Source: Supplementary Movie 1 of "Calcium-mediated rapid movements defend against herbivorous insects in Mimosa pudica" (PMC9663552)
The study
The authors made transgenic Mimosa pudica (sensitive plant) carrying a calcium sensor, and use calcium imaging, surface electrical recording, drugs and genome editing to study how leaves respond to touch, wounding and insect feeding.

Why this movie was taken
It is the touch experiment in an untreated leaf; a companion movie shows wounding with scissors. The plant expresses GCaMP6f (LjUBQ1 promoter), which brightens when cytosolic calcium rises. One panel shows part of a pinna, with paired leaflets along a central rachilla; the motor organ at the base of each leaflet is the tertiary pulvinus. The leaf was cut at the petiole base, kept in water and left until its leaflets opened. The pinna tip is touched with tweezers at the white arrow labelled "touch". Wide-field fluorescence is shown in false colour, apparently black and purple for low signal through red to yellow for high; no colour key is visible. The printed clock runs from 0.0 to 25.0 s over 151 frames, about 0.17 s apart. No scale bar is visible.

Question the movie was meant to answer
Does cytosolic calcium change in the pinna after its tip is touched, where and when, and how does any change relate to leaflet position?

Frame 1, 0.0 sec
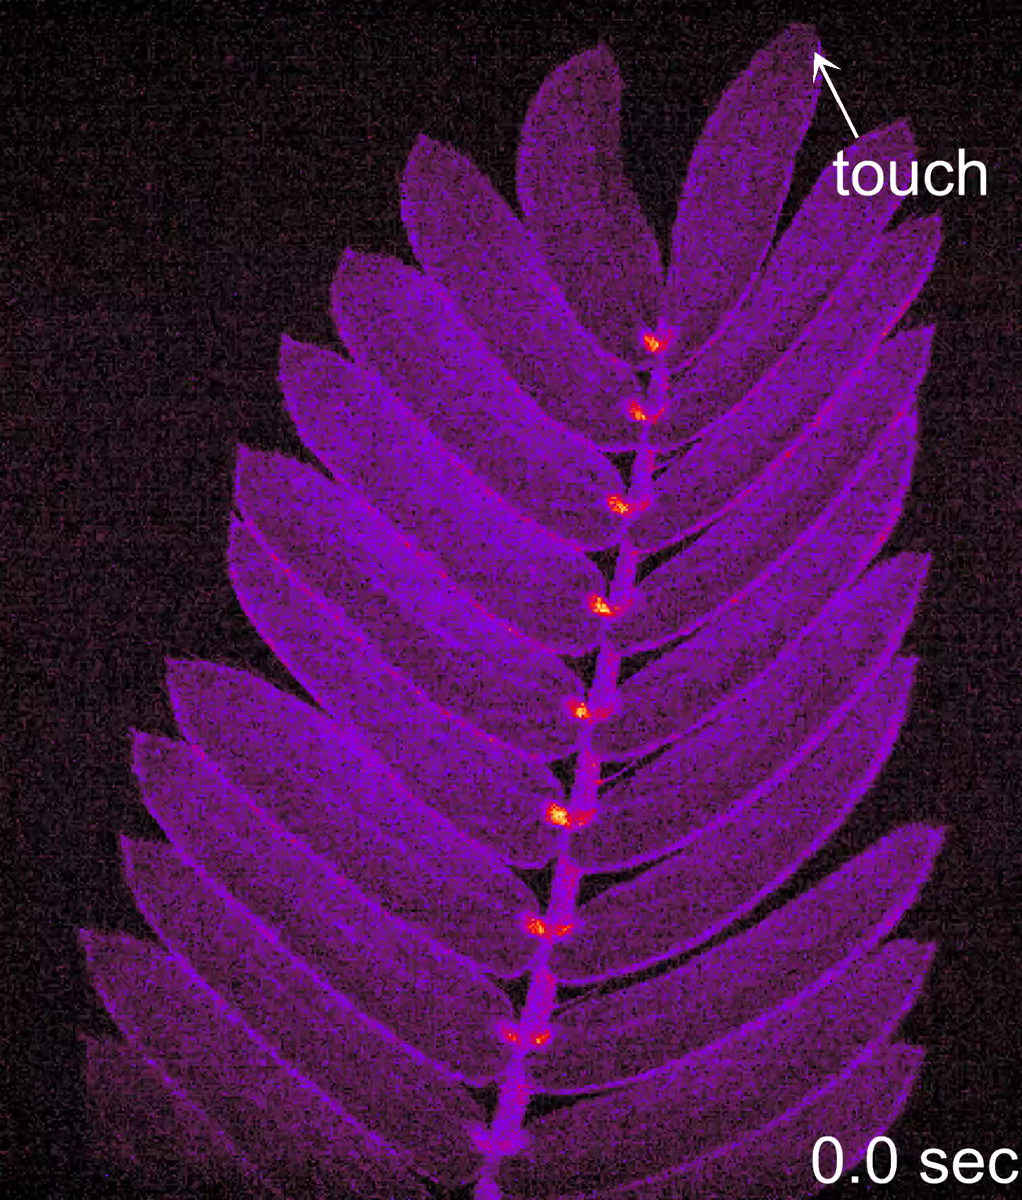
This pinna is a chain of small motors: each paired leaflet is hinged to the rachilla by a tertiary pulvinus, whose turgid motor cells hold the blade open. From other work on Mimosa, touch triggers an action potential that is thought to travel through living cells of the vascular bundle. When it reaches a pulvinus, motor cells on one side (the upper side in these leaflets, which fold upward) lose potassium, chloride and then water, so they shrink and the leaflet swings up. Calcium is a candidate link between the electrical signal and this ion loss. Touching one terminal leaflet tests whether a calcium rise spreads along the rachilla and whether it reaches each pulvinus before its leaflet moves.

The leaf is now at rest, with every leaflet in view spread open, so its motor cells are presumably turgid. GCaMP6f signal is low across the blades and only slightly higher in the rachilla, with no wave visible. Most pulvini already stand out as bright spots, unequal within many pairs. This could mean higher resting calcium, but small, densely packed motor cells with more sensor, autofluorescence or viewing angle could do the same, so only a change from this baseline will report a response.

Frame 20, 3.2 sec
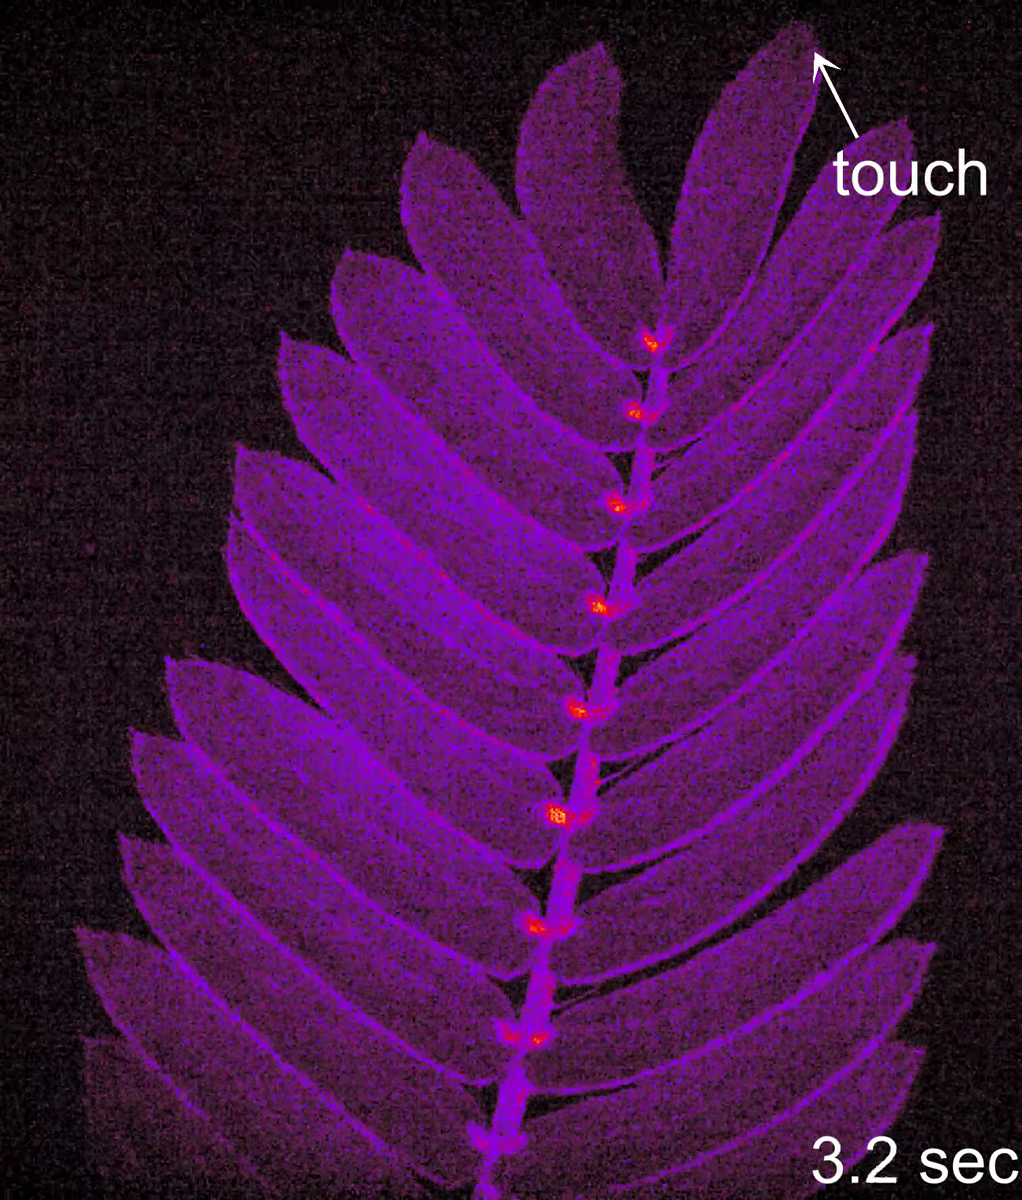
The pinna is still at rest: no calcium rise starts in the terminal leaflet or travels along the rachilla, and every leaflet stays open, so the motor cells have presumably kept their ions and turgor. No tweezers or deflection of the terminal leaflet can be seen, so the touch has probably not happened yet, although a contact too light to trigger an action potential would look the same.

GCaMP6f signal does drift down slightly, in the pulvini and more faintly in the blades. Because pulvini all along the pinna fade gradually, with no order from tip to base, bleaching of the sensor or settling illumination is more likely than a coordinated fall in calcium. The pulvini remain the brightest sites without any stimulus or movement, so their steady brightness is not itself the signal to fold. A real response should rise above this slowly falling baseline.

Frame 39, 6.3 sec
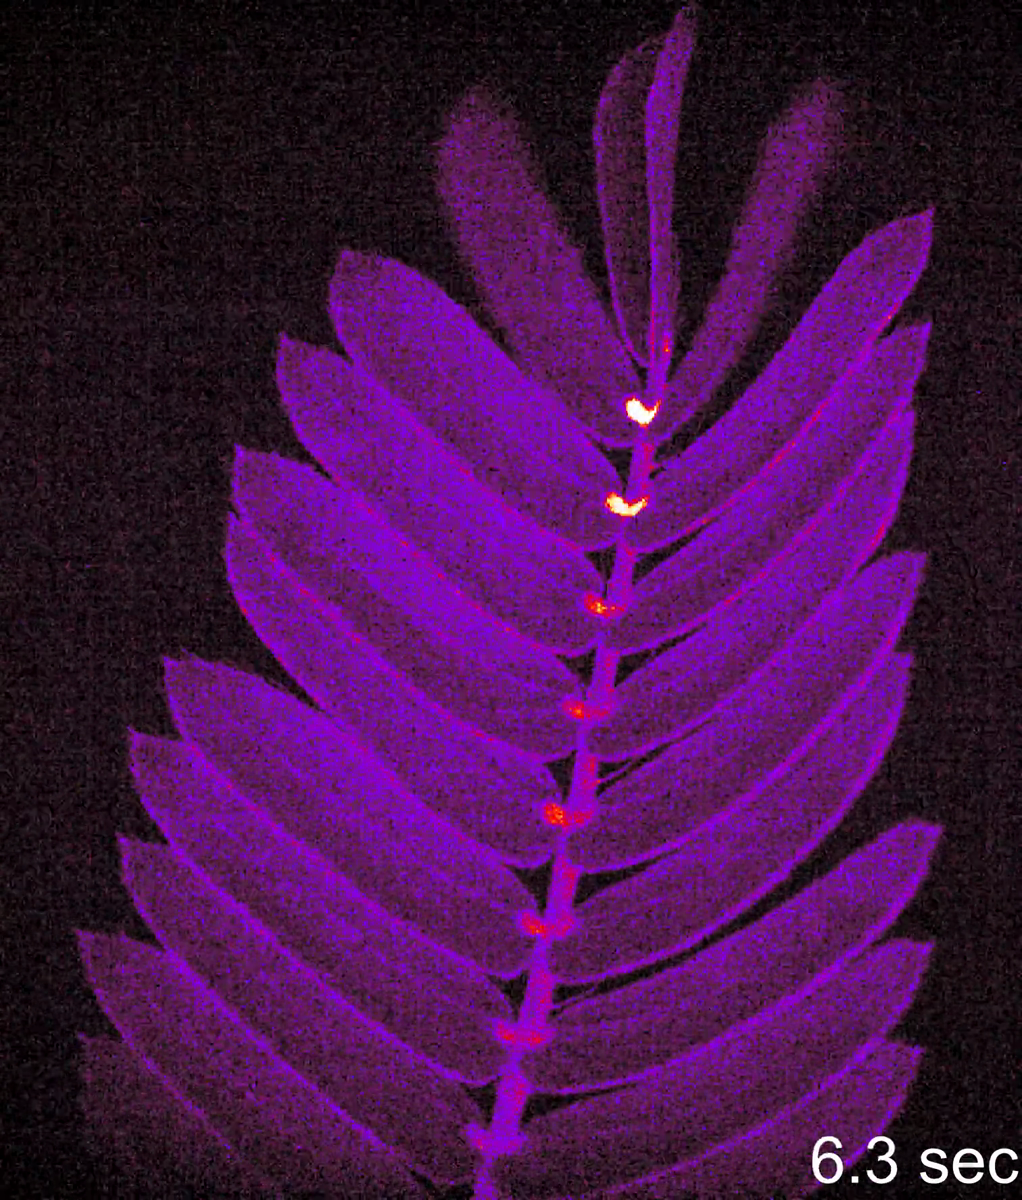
The touch has now set off a calcium signal that passes from pair to pair toward the base, with folding close behind. The tweezers reach the tip at about 4.8 s, and GCaMP6f flares in the terminal pair's pulvini by 5.0 to 5.1 s as those leaflets start to lift; half a second later they are nearly closed. The second pair stays dim and open until 6.0 s, then flares while its leaflets lie flat and lifts by 6.1 s. The third pair has just flared, at 6.3 s, and is also still flat. In both, calcium rises before visible movement, so motor cells probably use this rise to open ion channels, with water loss and shrinkage following.

The first relay took about 1 s and the next only 0.3 s, so passing the signal from the touched leaflet into the rachilla may be the slow step. The contact jolted the whole pinna, yet more basal pulvini stayed at baseline, so shaking alone does not explain this order. Blades show no comparable rise, though motion blurs them at contact; the rachilla just below the firing pair brightens faintly at most. The travelling signal, probably an action potential, seems to trigger strong calcium entry or release mainly in motor cells. The terminal spots have dimmed, through calcium recovery or because the folded blades hide them.

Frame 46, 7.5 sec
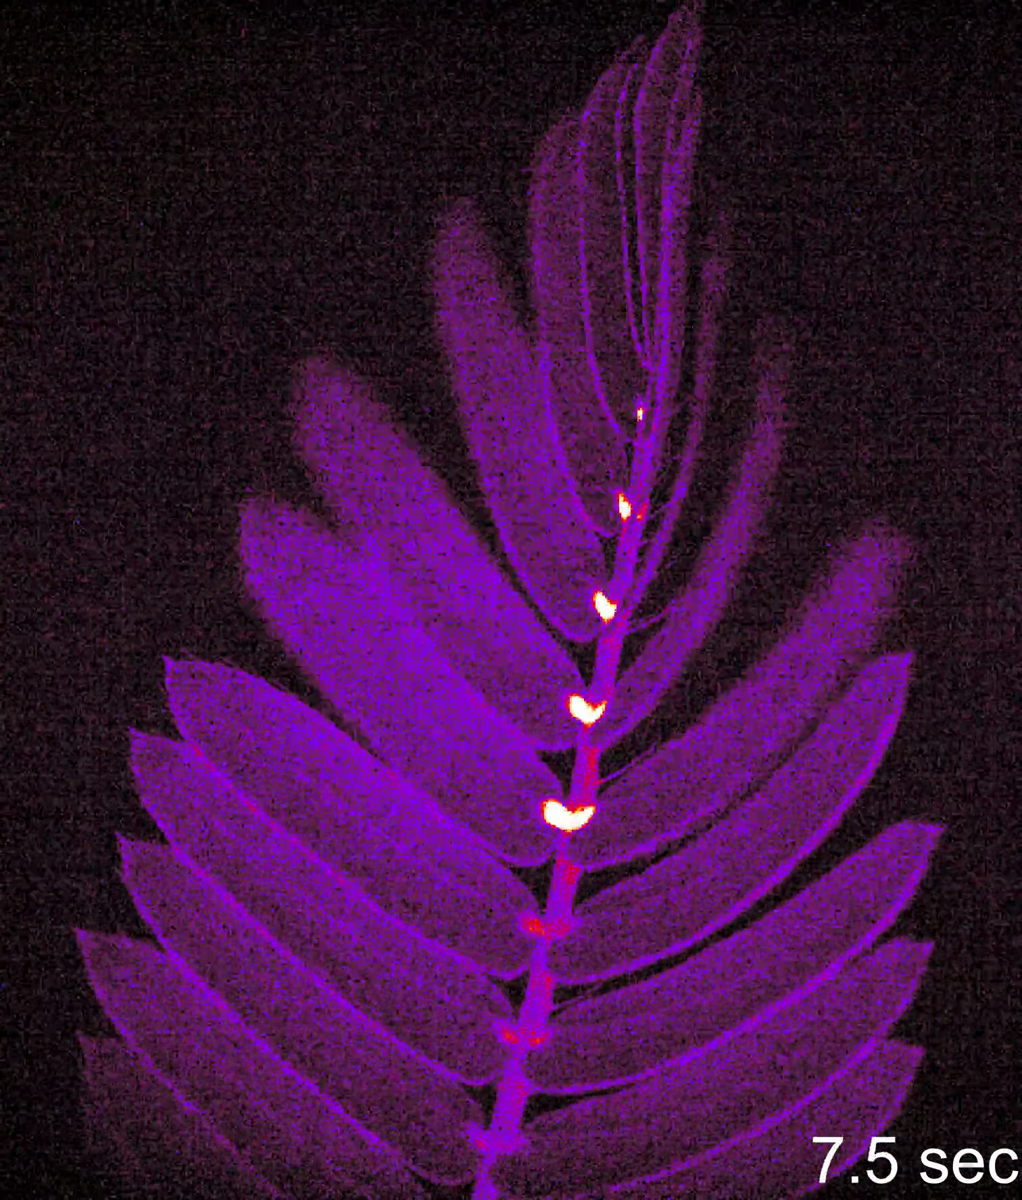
The calcium signal keeps relaying toward the base, and each pair of motors fires as it arrives. Since the last note the fourth, fifth and sixth pairs have flared in strict order, about 0.2 to 0.4 s apart, while more basal pulvini stay at baseline with their leaflets open. Both pulvini of a pair light up almost together, as expected if one signal, probably the action potential, runs down the shared rachilla. The sixth pair shows the coupling best: its GCaMP6f signal begins to climb while the leaflets lie flat, and they lift within about 0.2 s. That fits calcium acting upstream of ion and water loss, though timing alone does not prove it. The fifth pair flares and lifts within one frame, so its order cannot be told.

Folding takes longer than the flare, so several pairs are caught mid-swing. Bright signal persists in the second pair's pulvini for over a second. In the terminal pair one pulvinus disappears as the blades close, and its partner then shows for about half a second before it too vanishes abruptly under neighbouring leaflets. The earlier dimming there was therefore probably partly hiding rather than calcium recovery.

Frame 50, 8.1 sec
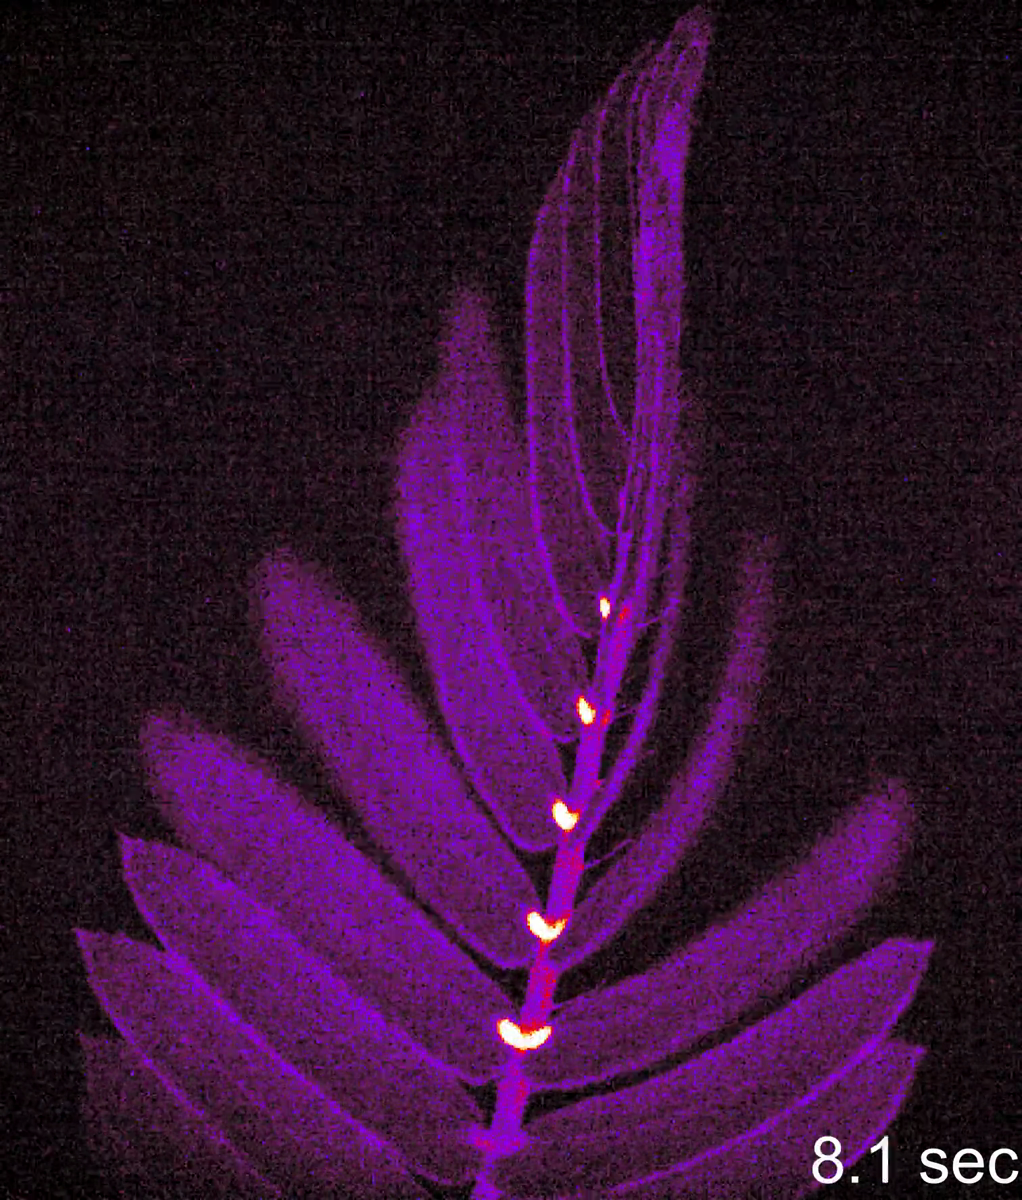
The signal keeps relaying toward the base without obvious weakening or slowing, recruiting the seventh pair and then the eighth. The seventh pair's pulvini begin to brighten at 7.6 s and the eighth's at 8.0 s, both with leaflets still flat; by the next frame each pair is fully bright and lifting. This repeated order supports calcium entry or release upstream of turgor loss, since the pair's own folding cannot have started the rise. An even step of roughly 0.3 s per pair suggests a signal regenerated along the rachilla, such as an action potential, rather than one fading with distance, although saturated brightness could hide small differences. The ninth pair remains at baseline.

Behind the front, the broad flare across each pair narrows as the leaflets close, and the second and third pairs' bright spots disappear. The bending pulvini and folded blades probably hide their motor cells, so calcium recovery cannot be timed here.

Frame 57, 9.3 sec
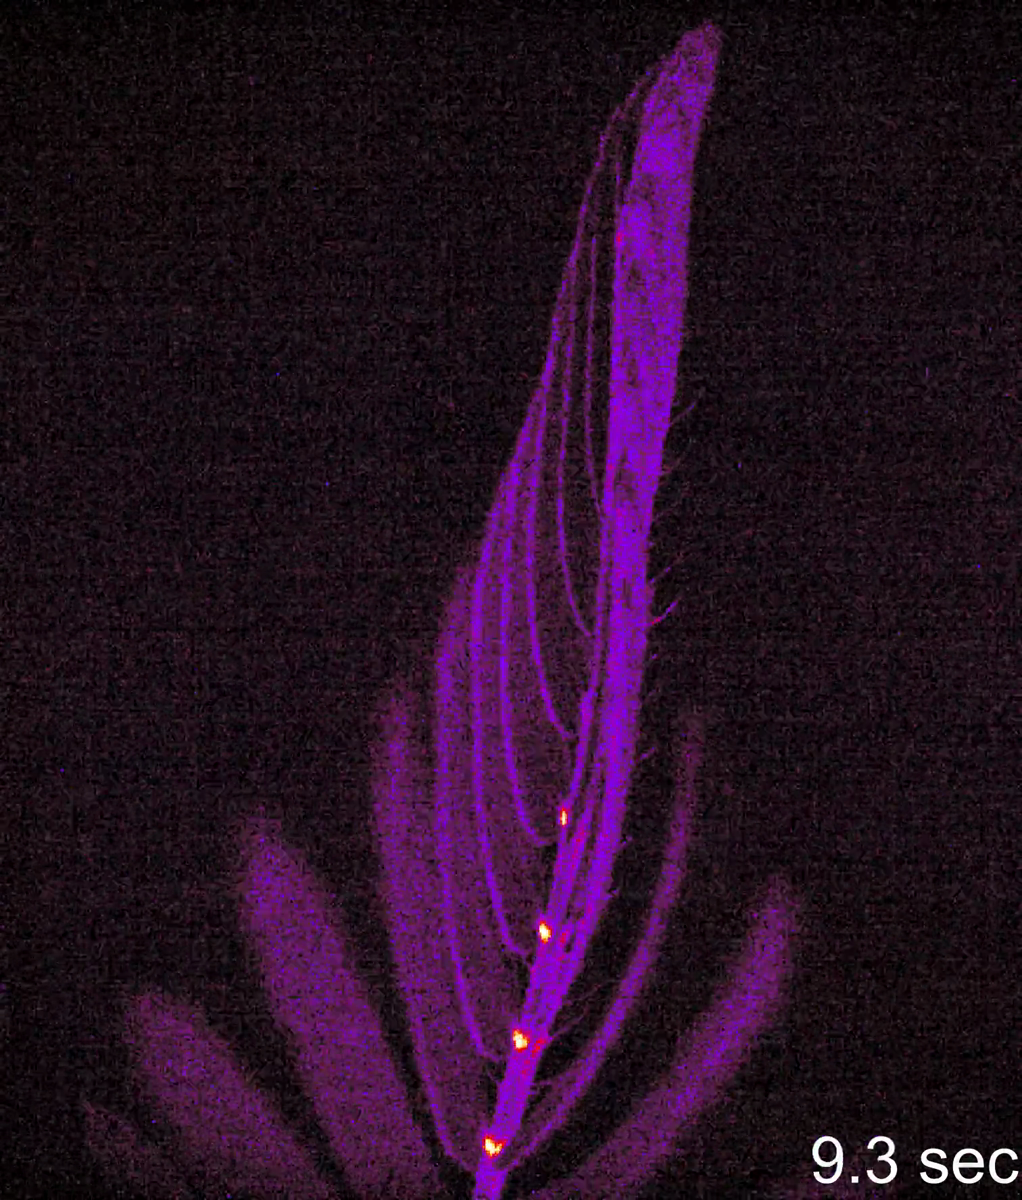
The signal has now fired the ninth pair, the last whose pulvini are in view, and has apparently run on out of view toward the base. The ninth pair's motor cells begin to brighten at 8.3 s with leaflets still flat, about 0.3 s after the eighth pair's; at 8.5 s they are fully bright and the leaflets are lifting. The tenth pair then lifts at 8.8 s, and an eleventh leaflet at 9.1 s. Their pulvini are out of view, so their calcium rise is inferred from the movement, but folding that keeps the same step of 0.3 s fits a signal still being regenerated.

The rachilla segment between the eighth and ninth pairs also brightens faintly as the front passes, as segments nearer the tip did in their turn. This is far weaker than any pulvinar flare, so it could be a small calcium rise in the conducting tissue or light scattered from the pulvini. Behind the front, the motor cells' broad flares narrow to small spots as the leaflets close. The fourth pair's spot and then the fifth's vanish, in firing order. Each pulvinus therefore seems to follow the same programme, offset by the signal's arrival. Calcium recovery, motor-cell shrinkage and closing blades could all reduce these spots. Folding continues through this dimming, as expected if calcium starts ion and water loss that then takes longer to complete.

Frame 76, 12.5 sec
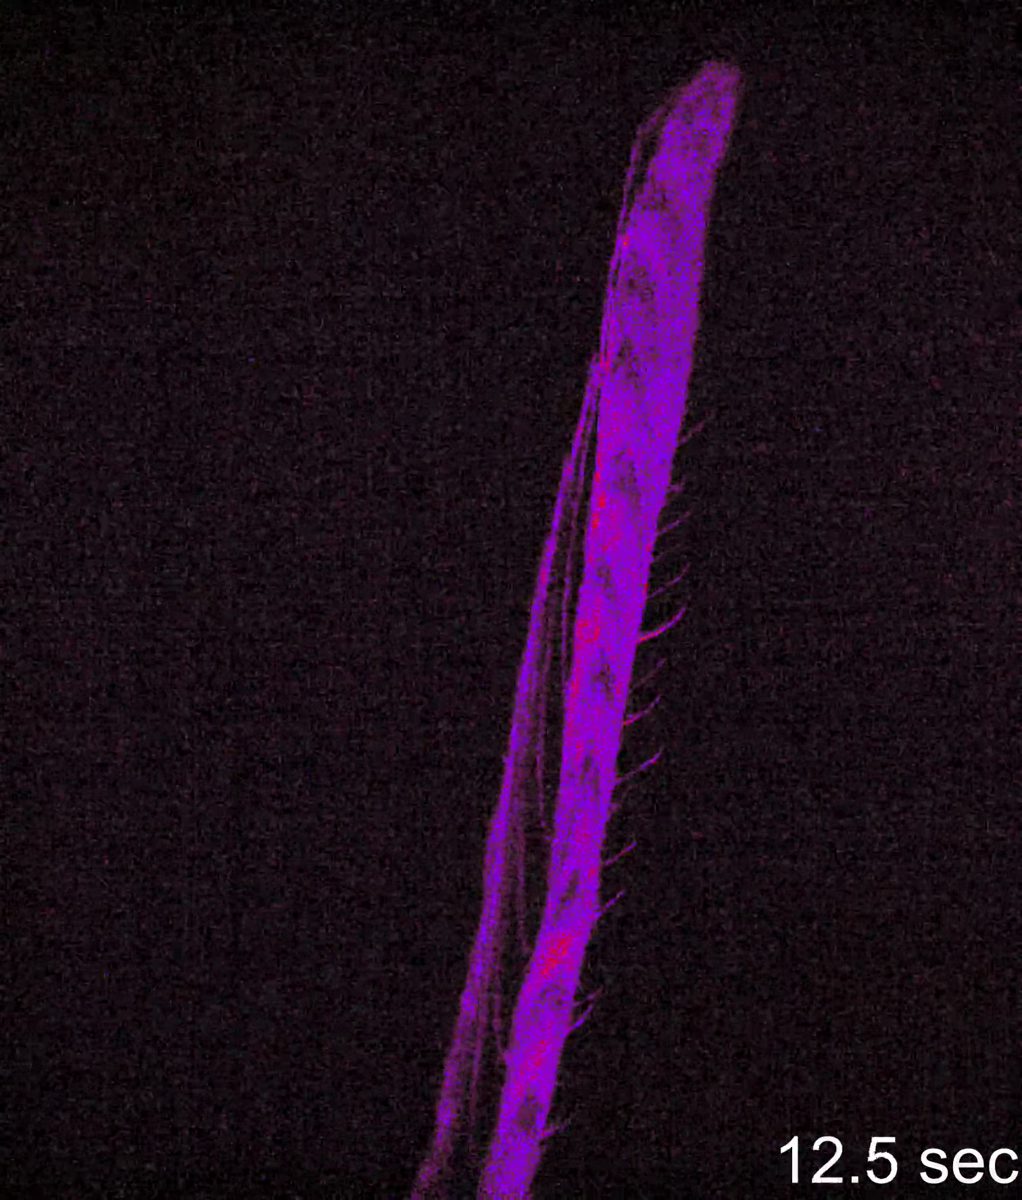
The pinna is completing its fold: the motor cells have finished most of their swing, and no new calcium wave appears. The basal leaflets that were still widely splayed at 9.3 s sweep forward and overlap, and the folded bundle keeps narrowing quickly near the base until about 11.7 s, then only slowly. That is expected once the motor cells on the folding side have lost most of the ions and water they will release. Slow residual shrinkage continues.

The remaining bright motor-cell spots disappear in firing order: the sixth pair's by 9.6 s, the seventh's by 10.0, the eighth's by about 10.9 and the ninth's by 11.5. These steps of 0.4 to 0.9 s exceed the 0.3 s between firings, so each more basal signal stays visible longer, from about 2.2 s in the sixth pair to 3.2 s in the ninth. Either the basal signals last longer or their leaflets cover them later. The pulvini were visible even at resting calcium, so their complete disappearance means hiding contributes; recovery is probable but unproven. Weak, diffuse patches now lie along the stacked blades, perhaps light from buried pulvini or overlapping tissue, rather than a clear calcium rise in the blades.

